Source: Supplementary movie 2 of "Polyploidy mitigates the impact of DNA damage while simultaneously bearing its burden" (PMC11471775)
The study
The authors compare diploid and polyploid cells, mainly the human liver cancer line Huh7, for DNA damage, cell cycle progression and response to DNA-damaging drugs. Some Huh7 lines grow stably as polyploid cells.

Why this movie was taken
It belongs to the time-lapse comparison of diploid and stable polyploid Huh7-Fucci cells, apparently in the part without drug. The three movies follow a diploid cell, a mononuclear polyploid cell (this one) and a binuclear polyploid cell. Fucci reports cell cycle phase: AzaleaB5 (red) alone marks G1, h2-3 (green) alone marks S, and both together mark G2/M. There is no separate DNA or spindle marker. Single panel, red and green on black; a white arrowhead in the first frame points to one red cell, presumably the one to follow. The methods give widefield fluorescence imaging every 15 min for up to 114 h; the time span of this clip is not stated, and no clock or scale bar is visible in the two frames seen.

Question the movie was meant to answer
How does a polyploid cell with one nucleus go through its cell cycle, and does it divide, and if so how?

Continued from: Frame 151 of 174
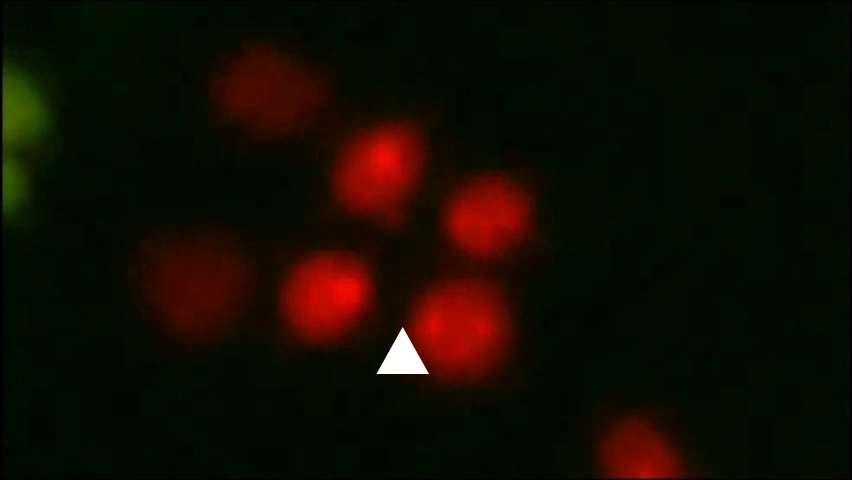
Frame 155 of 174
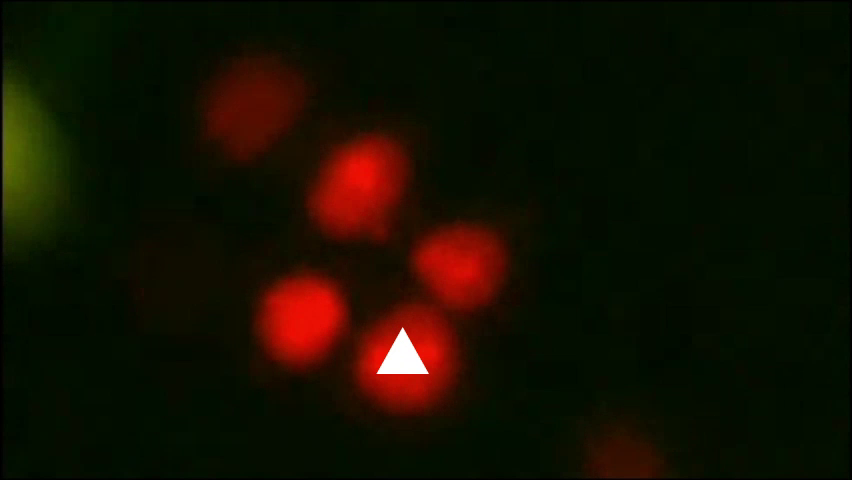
The three polyploid daughters stay in G1: they keep AzaleaB5, rising a little in all three, and show no h2-3, so none has visibly started replicating. They hold about the spacing they reached by frame 151. The nucleus that moves is the nearer neighbour's daughter, which slides in under the arrowhead and closes on the brightest polyploid daughter. That is crowding by another cell and says nothing against separate daughter cells; cytokinesis remains open. The bump on one daughter persists.

Other cells have moved on. One of the farther neighbour's daughters loses nearly all its AzaleaB5 by frame 155 while the bright nuclei hold theirs. With no matching spread, that strengthens early Cdt1 loss at S entry over flattening, about 4 h after its division at 10 min per frame, although h2-3 has yet to appear. The nearer neighbour's other daughter, at the field margin, also dims sharply by frame 155, perhaps for the same reason or because it is leaving view.

The h2-3-positive cell at the opposite edge changes from two defined bodies to a broad haze carrying both reporters by frame 154, suggesting nuclear envelope breakdown, though most of it lies out of view.

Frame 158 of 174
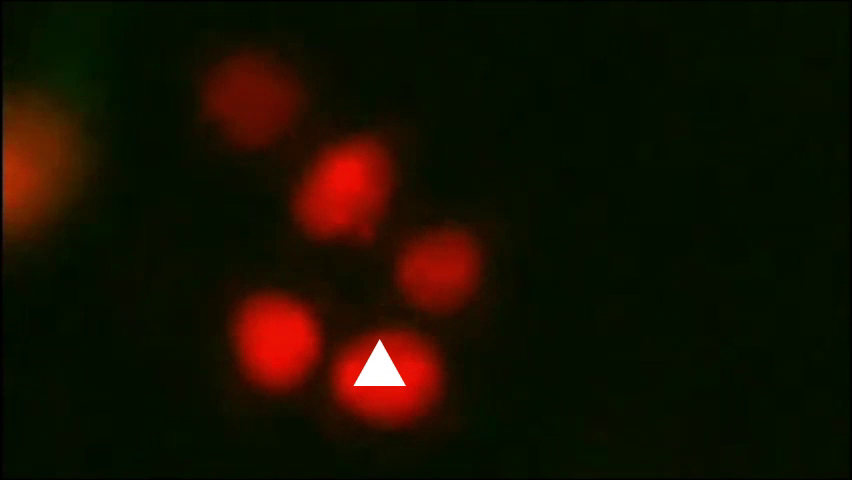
One of the three polyploid daughters, the one closest to the nearer neighbour's daughter, may be starting S phase. It loses about a fifth of its AzaleaB5 by frame 158 while its two sisters stay bright. It becomes rounder without spreading, so flattening is a poor explanation; Cdt1 destruction at new replication forks would fit, but a focus shift is possible and h2-3 has not appeared. At 10 min per frame this comes about 3 h after anaphase. The neighbour's daughter, under the arrowhead, becomes broader and slightly brighter in AzaleaB5, so it is still in G1 although it divided first, and it draws away from the dimming nucleus again.

The cell at the edge of the field supports its suspected mitosis: its haze keeps both reporters through frame 157, then loses most h2-3 by frame 158 while retaining AzaleaB5. APC/C has probably triggered anaphase, though the chromosomes are not resolved. The neighbour's other daughter, at the field margin, disappears, through Cdt1 loss or by leaving view.

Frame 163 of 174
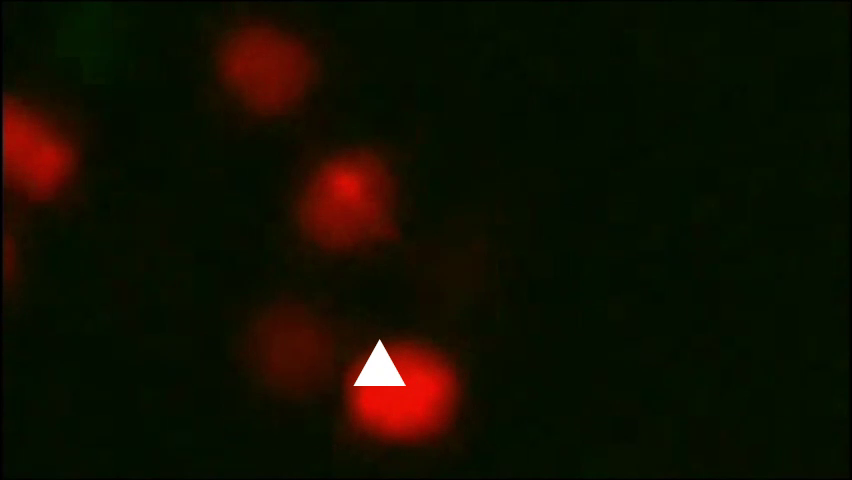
The polyploid cell's three daughters are now leaving G1, very probably into S phase. The first to dim falls to almost undetectable AzaleaB5. The brightest follows, still strong at frame 160 but down to about a quarter by frame 163. The third, which carries the bump, has lost more than a quarter, except at one bright spot, so it is probably starting too. All stay roughly in place while the neighbour's daughter beside them remains at full strength, so active Cdt1 destruction at replication forks fits better than a lamp or focus change. h2-3 has not appeared, but it lagged earlier too.

At 10 min per frame this is 3–4 h after their anaphase, and the first two reach half their AzaleaB5 only about 15–30 min apart. The neighbour's daughter, under the arrowhead, is still in G1 after about 6 h. Such close timing in the siblings does not tell separate cells from nuclei sharing a cytoplasm.

The mitotic cell at the field edge still holds some h2-3 through frame 159, so its loss at frame 158 was only partial. It is gone by frame 160, and AzaleaB5 then condenses into a bar with a second body beyond, consistent with anaphase or telophase.

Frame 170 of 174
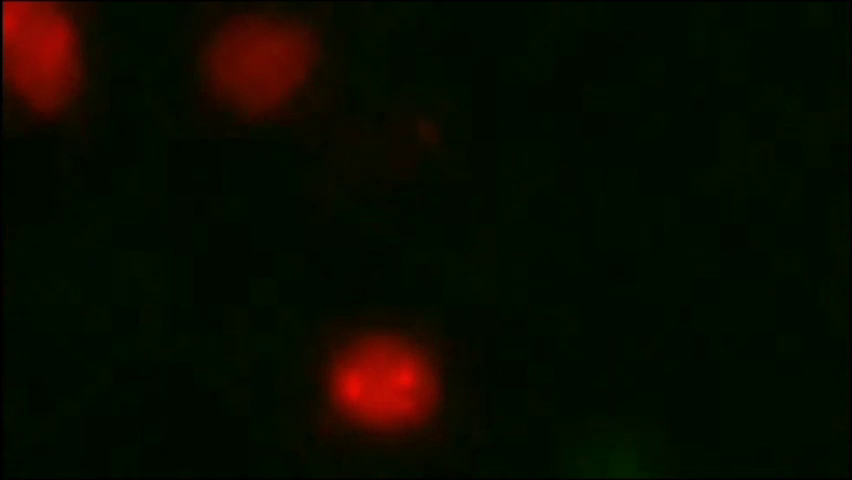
All three polyploid daughters have now left G1. The second finishes clearing by about frame 164, and the third goes from partial to almost complete AzaleaB5 loss by frame 169, so its earlier dimming was very probably S entry too. At 10 min per frame, all three pass half-loss within about 45 min of each other, roughly 3–4 h after anaphase. The tripolar division has not stopped them from losing the Cdt1 reporter as at a normal G1 exit, although none yet shows convincing h2-3.

The small AzaleaB5 body on the third daughter outlasts the main signal and separates from its edge as the nucleus empties. It could be a micronucleus, where poor import or faulty replication would spare the Cdt1 reporter, or just an aggregate.

The nearer neighbour's daughter, the last bright nucleus of the group, holds AzaleaB5 through frame 169 and dims by frame 170 while nuclei farther away stay bright, so it may be starting Cdt1 destruction more than 7 h after its own division. Two foci stand out as its diffuse pool falls; they may be nucleolar or aggregated reporter. At the field margin, h2-3 appears where its sister's AzaleaB5 vanished, which supports S entry there.

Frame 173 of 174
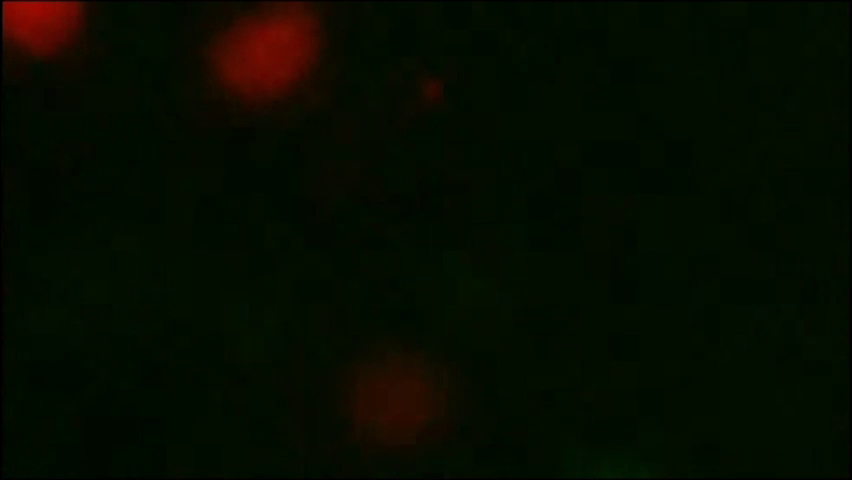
The nearer neighbour's daughter is now very probably entering S phase, the last of the clustered nuclei to do so. Its AzaleaB5 falls steeply through frames 172 and 173 to a faint trace, while two nuclei farther away stay bright in G1. That fits CUL4-Ddb1 destroying the Cdt1 fragment on replication-bound PCNA. Its edge also softens, so a local focus shift may add to the loss. Its two foci vanish with the diffuse pool, so they were probably accessible, degradable reporter rather than inert aggregates.

The small AzaleaB5 body beside the cleared polyploid daughter persists and moves away from the nucleus's residual signal. A micronucleus that replicates poorly or late remains plausible, but debris would look similar.

The three polyploid daughters stay free of AzaleaB5. Only the first to clear shows a possible trace of h2-3, at the limit of detection, although this reporter is plain in the cell at the field margin that cleared earlier. So the polyploid cell's three-way division yields nuclei that all leave G1 within an hour of each other; their S-phase progress, chromosome content, cytoplasmic separation and long-term survival remain unknown.

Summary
Proteolysis runs the Fucci readout: CUL4-Ddb1 destroys the Cdt1 reporter (AzaleaB5) during replication, and APC/C destroys the Geminin reporter (h2-3) from anaphase through G1. Every third frame repeats the one before, so 174 frames hold 116 images; at 15 min each, the clip spans about 29 h and a frame is worth 10 min on average.

The mononuclear polyploid cell stays in G1 until frame 27 (about 4 h), then loses AzaleaB5 by frame 31 as replication probably begins. h2-3 builds up, and AzaleaB5 returns, as a trace by frames 95–98 and clearly by 113–121, marking G2 after about 11–14 h without it. Its envelope opens at frame 136 (22.5 h), about 2 h after its neighbours'. Inside the rounded cell, AzaleaB5 outlines a branched shape; h2-3 vanishes at frame 140, and three AzaleaB5-positive G1 nuclei form by frames 142–143.

The three daughters can be followed to the end. The fourth bright nucleus, which the arrowhead overlies from about frame 151, is the nearer neighbour's daughter. All three polyploid daughters lose AzaleaB5 between frames 158 and 170, probably at S entry, although h2-3 has not convincingly appeared. Both neighbours appear to divide in two.

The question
The movie answers this partly: clearly for the cycle, strongly for a three-way nuclear division, but not for cell separation. The mononuclear polyploid cell passes through G1 (frames 1–27), S (31 to about 95–113), G2 (to 135) and mitosis (136–141) in normal order, without skipping mitosis. It then forms three nuclei rather than two (142–145), after a branched figure at frame 139, which points to a tripolar spindle and agrees with the authors' label, multipolar mitosis. Neither spindle nor DNA is labelled, so spindle polarity and chromosome shares are inferred. Cytokinesis is unseen, so three nuclei could mean three cells, or one binucleate and one mononucleate cell. It is one cell, so frequency is unknown.

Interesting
1. This tripolar mitosis is not visibly prolonged. Envelope opening to h2-3 loss takes about 45 min, against 30–45 min in the neighbours and about 30 min in the authors' diploid movie. That is not a rule: in their binuclear movie, two three-way mitoses take about 3 h and about 1 h. Other cancer cells prolong multipolar metaphase and can enter anaphase with checkpoint protein still on kinetochores [PMC2289843], so the checkpoint here may be satisfied or bypassed. Confidence is moderate, from few cells. Test: image centrin, H2B, tubulin and MAD2 every 2–3 min, with and without MPS1 inhibition.

2. The three daughters reach half their AzaleaB5 about 3–4 h after anaphase, within about 45 min of each other. The diploid movie's two daughters take about 3 and 4 h; the nearer neighbour's two take about 4.5 and 7.5 h. Probably uneven chromosome sharing does not trigger prompt G1 arrest, and Huh7's mutant p53 (Y220C) [PMC9099615] could contribute. Confidence is high for sister identity, moderate for G1 exit and low for cause. Test: pulse EdU, add H2B and a membrane marker, count chromosomes and restore wild-type p53.

3. One polyploid daughter carries a small AzaleaB5 bump from about frame 146, within 1 h of anaphase; it outlasts the nucleus's own signal and moves away (frames 163–173). It could be a micronucleus from a chromosome left behind, replicating late or importing CUL4-Ddb1 factors poorly. Confidence is low to moderate; debris looks similar. Test: correlate live imaging with DNA, lamin B1, PCNA and EdU staining.

